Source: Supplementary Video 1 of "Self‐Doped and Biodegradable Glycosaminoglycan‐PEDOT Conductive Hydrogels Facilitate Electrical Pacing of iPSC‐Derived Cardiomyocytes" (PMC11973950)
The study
The authors make injectable, biodegradable hydrogels from sulfated sugar polymers carrying side chains of the conductive polymer PEDOT, and test their electrical behaviour and how heart muscle cells on them respond to electrical stimulation.

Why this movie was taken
It is one of a set comparing hydrogels, electrode layouts, and stimulated with unstimulated cells. Human iPSC-derived cardiomyocytes (WTC-11 line) expressing GCaMP (green, brighter when calcium rises) were seeded as a monolayer on a heparin-PEDOT hydrogel (HepK-PEDOT) in a PDMS well. Both platinum wire electrodes lie inside the gel, 3 mm apart (horizontal configuration). Listed stimulation: 5 V, 20 ms pulses, 1 Hz. Widefield fluorescence, Tyrode buffer, 37 °C. Single panel. The methods give 60 s recordings; frame interval and scale are not given.

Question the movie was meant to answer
How does the calcium signal behave over time and across the field during electrical stimulation?

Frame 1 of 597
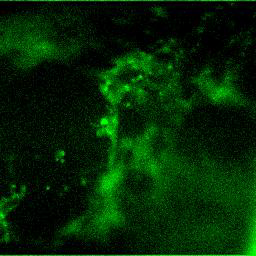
Human iPSC-derived cardiomyocytes sit on a heparin-PEDOT gel and report their cytosolic calcium through GCaMP. In cardiomyocytes generally, depolarization opens L-type calcium channels, the entering calcium releases more from the sarcoplasmic reticulum through ryanodine receptors, and myofilaments contract until SERCA and the sodium-calcium exchanger clear it. Gap junctions pass the depolarization from cell to cell, so a connected sheet fires almost as one. iPSC-derived cells are immature and often beat on their own, so the test is whether 1 Hz pulses through the gel set the rhythm and whether distant cells follow together.

Here the cells form a patchy network rather than an even monolayer: a clustered, ring-like group narrows into a thin strand that joins broader cell masses, with apparently separate islands to either side and dark, cell-poor gel between. The strand could carry excitation between clusters, whereas the islands may lack such a path, although dim cells could be hidden. Blurred masses probably lie at other depths on an uneven gel. Small, round, bright bodies beside the strand may be rounded or dying cells with high resting calcium, or debris. GCaMP is dim to moderate across most of the network, but brightness also reflects expression and thickness, so one frame cannot tell rest from a transient.

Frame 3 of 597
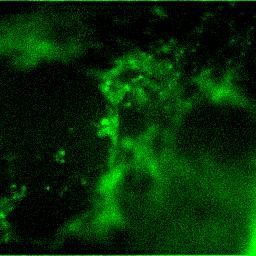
The cardiomyocytes complete the upstroke of a calcium transient and reach its top. Mean GCaMP across the field climbs about 14% from frame 1, nearly all of it by frame 2, and levels off at frame 3. The ring-like cluster, the strand, the masses below it and the branch beside it all brighten, so calcium release is still raising cytosolic calcium at first and is then balanced by SERCA and the sodium-calcium exchanger. Cell positions change little, as expected if the cells were already shortened at frame 1, though that is a guess.

The left island is out of step: its GCaMP is already at its height in frames 1–2 and slips by frame 3 while the network is still cresting. It probably fired slightly earlier, or clears calcium sooner.

If the 597 frames span the 60 s recording, this interval is only about 0.2 s, a fifth of a 1 Hz cycle, so no rhythm can be judged yet. The isolated round body farther left holds its brightness, which fits debris or a cell that is not cycling calcium.

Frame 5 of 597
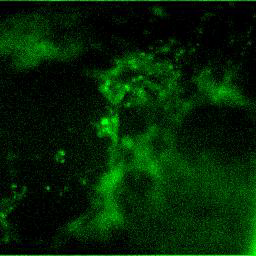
Calcium starts to fall across the cardiomyocytes. GCaMP barely changes from frame 3 to 4, the crest of the transient, then drops clearly by frame 5 in the ring, strand, lower masses, branch and islands on both sides. This fits the start of decay, with SERCA probably returning calcium to the sarcoplasmic reticulum and the sodium-calcium exchanger expelling the rest. The left island is ahead of the rest: it has been dimming since frame 3, while the ring and strand hold their level until frame 4.

The isolated round body keeps nearly the same brightness, which argues against a lamp change or bleaching as the cause and suggests that it is not cycling calcium. The round bodies clustered beside the strand mostly dim with the network, so they are probably living, cycling cells or lie over them. The apparently separate islands dim in nearly the same interval as the network, so they may share a rhythm, through the field pulses or unseen cell contacts. One decline cannot show pacing; a repeated rise at about 1 Hz would be needed.

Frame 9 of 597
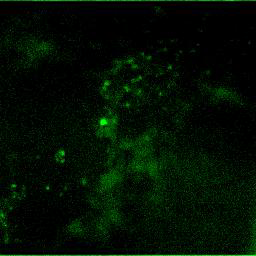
The cardiomyocytes finish clearing most of the calcium from this transient and approach a diastolic level. GCaMP falls steeply through frame 7, then little more by frame 9, the slowing curve expected when SERCA and the sodium-calcium exchanger run short of calcium to remove. The ring-like cluster, strand, lower masses and right island fade nearly together. The left island again runs ahead: it is lowest by frame 8 and already brightening at frame 9, when the rest of the field is at or near its minimum. A cell group with no visible link to the network is therefore the first to start the next beat.

As cytosolic signal drains from the ring, bright puncta remain, perhaps autofluorescent material, debris or damaged cells with high calcium. The brightest body beside the strand and the strand-linked masses shift slightly back as calcium falls, while the isolated body farther left stays put; this probably reflects mechanical relaxation as calcium leaves the myofilaments.

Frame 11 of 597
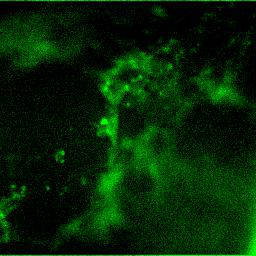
The cardiomyocytes fire a new calcium transient. GCaMP jumps in one frame from near-diastolic to clearly raised and climbs further by frame 11, in the ring-like cluster, strand, lower masses and islands alike. L-type calcium entry triggering sarcoplasmic reticulum release would produce such a rise; per frame it is about as steep as the preceding fall, so release only modestly outpaces removal, or GCaMP and the frame rate blunt it. The strand refills along its whole length, so it contains excitable cells that could link the clusters.

The left island leads, already refilling at frame 9 and nearly full by frame 11, so it is not driven through the visible strand. The field may capture it first, or tissue beyond the view may excite it. Within the network no order can be seen: iPSC-derived monolayers paced at 1 Hz conduct at about 9 cm/s (PMC7844414), which would cross 3 mm in roughly a third of a 0.1 s frame. Frame 11 resembles frame 1, which fits 1 Hz pacing, but one repeat cannot exclude spontaneous beating.

The isolated round body stays steady while the bodies beside the strand brighten and the brightest one shifts slightly, probably pulled by contracting neighbours.

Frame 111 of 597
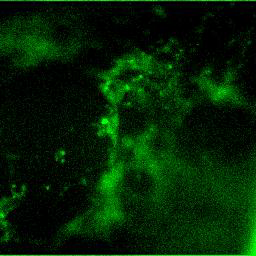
The cardiomyocytes cycle calcium ten times between frames 11 and 111, once every ten frames, with no missed or extra beat; that is 1 Hz if the recording lasts 60 s. The latest beat repeats the earlier sequence: a low at frame 109, a network-wide GCaMP rise at 110 and a further climb at 111. Each beat arrives on the same frame, which strengthens the case for pacing, though a steady intrinsic rhythm could look similar and no pulses are marked.

In the preceding cycle, calcium peaks around frames 102–103 and then drains steeply through 107, so frame 111 is still on the upstroke. Peak and trough have both sunk a little since the opening beats while the swing between them is nearly kept, as bleaching or fading background would give. The signal flattens before each new rise, which suggests that SERCA and the sodium-calcium exchanger still clear each load.

The ring, strand, lower masses and right island rise nearly together, but the left island still leads, brightening at 109. The isolated round body stays steady, consistent with a non-cycling cell or debris.

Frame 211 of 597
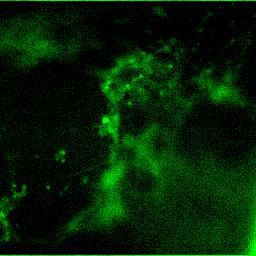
The cardiomyocytes hold the same calcium rhythm, with every beat from frame 111 to 211 peaking ten frames after the last. GCaMP is again lowest near frame 209, rises across the network at 210 and climbs further at 211, after a peak near 203. The same field filmed without stimulation (Supplementary Video 2) beats only about every 19 frames, with intervals from about 15 to 19.5. These cells therefore run nearly twice as fast and far more evenly here than on their own, so pacing at one beat per pulse is the best explanation.

The strand and the masses below it now sit closer to the ring than at frame 111. Both frames catch the same phase of the beat, so this is not a difference in contraction: the tissue has crept, by about 2% of the field width in the lowest mass, several times its per-beat movement measured below. Tissue compaction or yielding gel could do this.

The swing between peak and trough is unchanged, so calcium release and removal show no sign of failing. The left island still leads the ring by roughly half a frame, while the remaining tissue rises nearly together; field capture and gap-junction spread remain inseparable there.

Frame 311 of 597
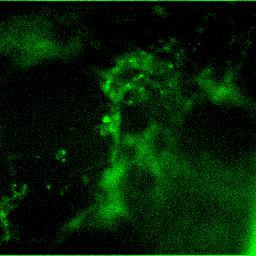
The cardiomyocytes are still cycling calcium in the same rhythm, ten more evenly spaced beats since frame 211. GCaMP is lowest near frame 309 and rises across the ring, strand, lower masses and right island at 310–311, with the left island again ahead. That fits continued one-to-one capture by the pulses.

GCaMP climbs for about four frames to a peak near 303, then falls as steeply to 307. Immature iPSC-derived cells, with few T-tubules, often release calcium slowly, and GCaMP kinetics probably blunt the rise further.

The branch and the mass beside the strand keep more signal in the trough than the ring. Slow clearance is an unlikely cause, because their signal falls along the same time course as the ring's; thicker tissue, out-of-focus glow or stronger expression fits better. Frame 311 is slightly dimmer than frame 211 at the same point of the beat. Peak and trough have sunk together with the swing unchanged, so this looks like bleaching or fading background rather than failing release.

The lower strand and masses keep creeping toward the ring, while the separate islands and isolated body move much less.

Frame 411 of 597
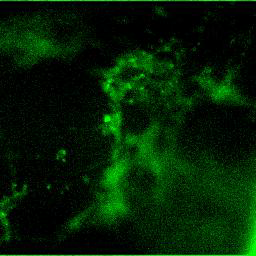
The cardiomyocytes keep the same calcium rhythm. GCaMP peaks near frame 403, falls steeply through 407, is lowest around 409 and climbs again across the network at 410–411. Forty beats have now followed frame 11, each ten frames after the last with none skipped, which is what one-to-one capture by an external pacer predicts. The cells of the network could still be following pulses directly or relaying excitation through gap junctions.

The ring again drains to scattered puncta while the branch and masses keep a diffuse signal. Their decline keeps pace with the ring's, so out-of-focus or thicker tissue explains the difference better than slower calcium removal.

The strand and lower masses have moved farther toward the ring since frame 311, at the same phase of the beat, so this continues the slow creep rather than showing a stronger contraction. The lowest mass has now travelled between 4 and 5% of the field width, the side islands about 1% or less.

Peaks and troughs fade slowly and together while the calcium swing stays constant, so I see no fatigue or calcium overload; bleaching or fading background is the likelier cause.

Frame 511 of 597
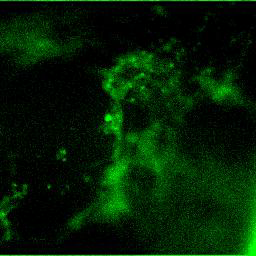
The cardiomyocytes keep cycling calcium at the same rhythm. GCaMP peaks near frame 503, falls steeply through 507, bottoms near 509 and climbs again across the network by 511. Every interval since frame 11 has lasted ten frames, near 1 Hz if the recording is 60 s, against the slower and less even beat of the same field without stimulation. That strongly favours capture by the pulses.

Successive peaks match closely and do not alternate in height, so there is no alternans, in which strong and weak releases take turns; the sarcoplasmic reticulum appears to refill fully enough between beats at this rate. The swing from trough to peak is the same as 400 frames earlier.

The right island refills along with the ring and strand, by direct field capture or hidden contacts. The left island still brightens first, at 509, and dims first. The strand and lower masses have crept farther toward the ring at an unchanged phase of the beat, while the isolated round body has moved far less and stays steady in brightness. I see no clear sign of exhausted release, failing calcium removal or cell loss.

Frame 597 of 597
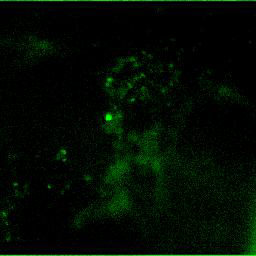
The cardiomyocytes end the recording still cycling, caught here in the late decay of another calcium transient. GCaMP falls to its low near frames 588–589, is strongly raised by 591, peaks at 592–593 and drains through 597, which closely matches 587. The dimness against frame 511 is therefore mainly a later phase of the beat, not failing calcium release or cell loss. This cycle again lasts ten frames, near 1 Hz if the recording is 60 s.

The brightest body beside the strand shifts slightly as calcium peaks and returns as it falls, probably pulled by contracting neighbours, so contraction still seems coupled to calcium. The ring, strand, masses and right island rise and fade nearly together, the left island still rises and fades before them, and the isolated round body stays steady.

The whole field has followed one stable rhythm. Since the same field beats about half as fast and less evenly without stimulation (Supplementary Video 2), capture by the pulses is well supported even though none is marked. The frame rate cannot separate direct field excitation from gap-junction spread within the network.

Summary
The cardiomyocytes form a patchy, strand-linked network on the conductive gel and repeat a whole-field calcium transient every ten frames. In cardiomyocytes generally, depolarization admits calcium and triggers sarcoplasmic reticulum release, then SERCA and the sodium-calcium exchanger clear it. Here the movie opens near the top of a beat: GCaMP peaks at frame 3, falls to a low at 9, rises at 10–11 and peaks again at 13, about four frames after each trough. Sixty peaks follow at ten-frame spacing with no gap, extra beat or alternation. If the recording lasts 60 s, the rhythm is 1 Hz; two other movies listed at 1 Hz (Supplementary Videos 3 and 5) match that timing.

Peak and trough fade slowly together, but the swing between them shrinks by only about 4%, so release and clearance do not fail. The lower strand and masses creep toward the ring throughout, on top of smaller movements with each beat.

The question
In time, calcium oscillates at one transient per ten frames from start to end. The same field without stimulation (Supplementary Video 2) beats about every 19 frames, with intervals from about 15 to 19.5; here the interval varies by only about 0.01 frame. Doubling and regularizing the rate in the same tissue is strong evidence for one-to-one capture, although no pulse is marked and no onset of pacing is filmed. The paced transients are also shorter, about 4.8 against 6.0 frames at half height, as if each beat adapts to the faster rate.

Across the field, the ring, strand, masses and right island rise within about a fifth of a frame of one another, and the blurred upper mass lags the ring by about that much. The left island leads the ring by about 0.6 frame in every beat: see frames 8–10. The spatial answer is therefore near-synchrony with one consistent leader, but not a conduction map.

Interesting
First, the left island, with no visible link to the network, fires first. It leads without stimulation too, by about 0.25 frame, so the field did not create the order, though pacing seems to widen it. Earlier capture, excitation arriving from beyond the view, or faster local calcium release could explain it. At the 9 cm/s reported for iPSC-derived monolayers at 1 Hz (PMC7844414), about 0.06 s would mean some 5 mm of travel, more than the electrode gap, so simple fast conduction fits poorly. I am confident of the lead, unsure of the cause. Fast voltage imaging, a gap-junction blocker and reversed polarity would test it.

Second, the lowest mass travels about 7% of the field width toward the ring by the last beats compared at the same phase, while the side islands and isolated body move about 1%. The unstimulated movie shows almost no creep. Uneven movement argues against stage drift alone; tissue compaction, gel yielding under faster beating, or a gel response to voltage are possible. Beads in the gel, with pacing and blebbistatin in all combinations, would separate them.

Third, bright puncta persist in the drained ring, and the isolated round body does not cycle, which could mean debris or damaged cells. The branch and upper mass keep a diffuse diastolic signal, but decay on the ring's time course, so thick or out-of-focus tissue is likelier than slow clearance. A viability dye and confocal or ratiometric calcium imaging would help.

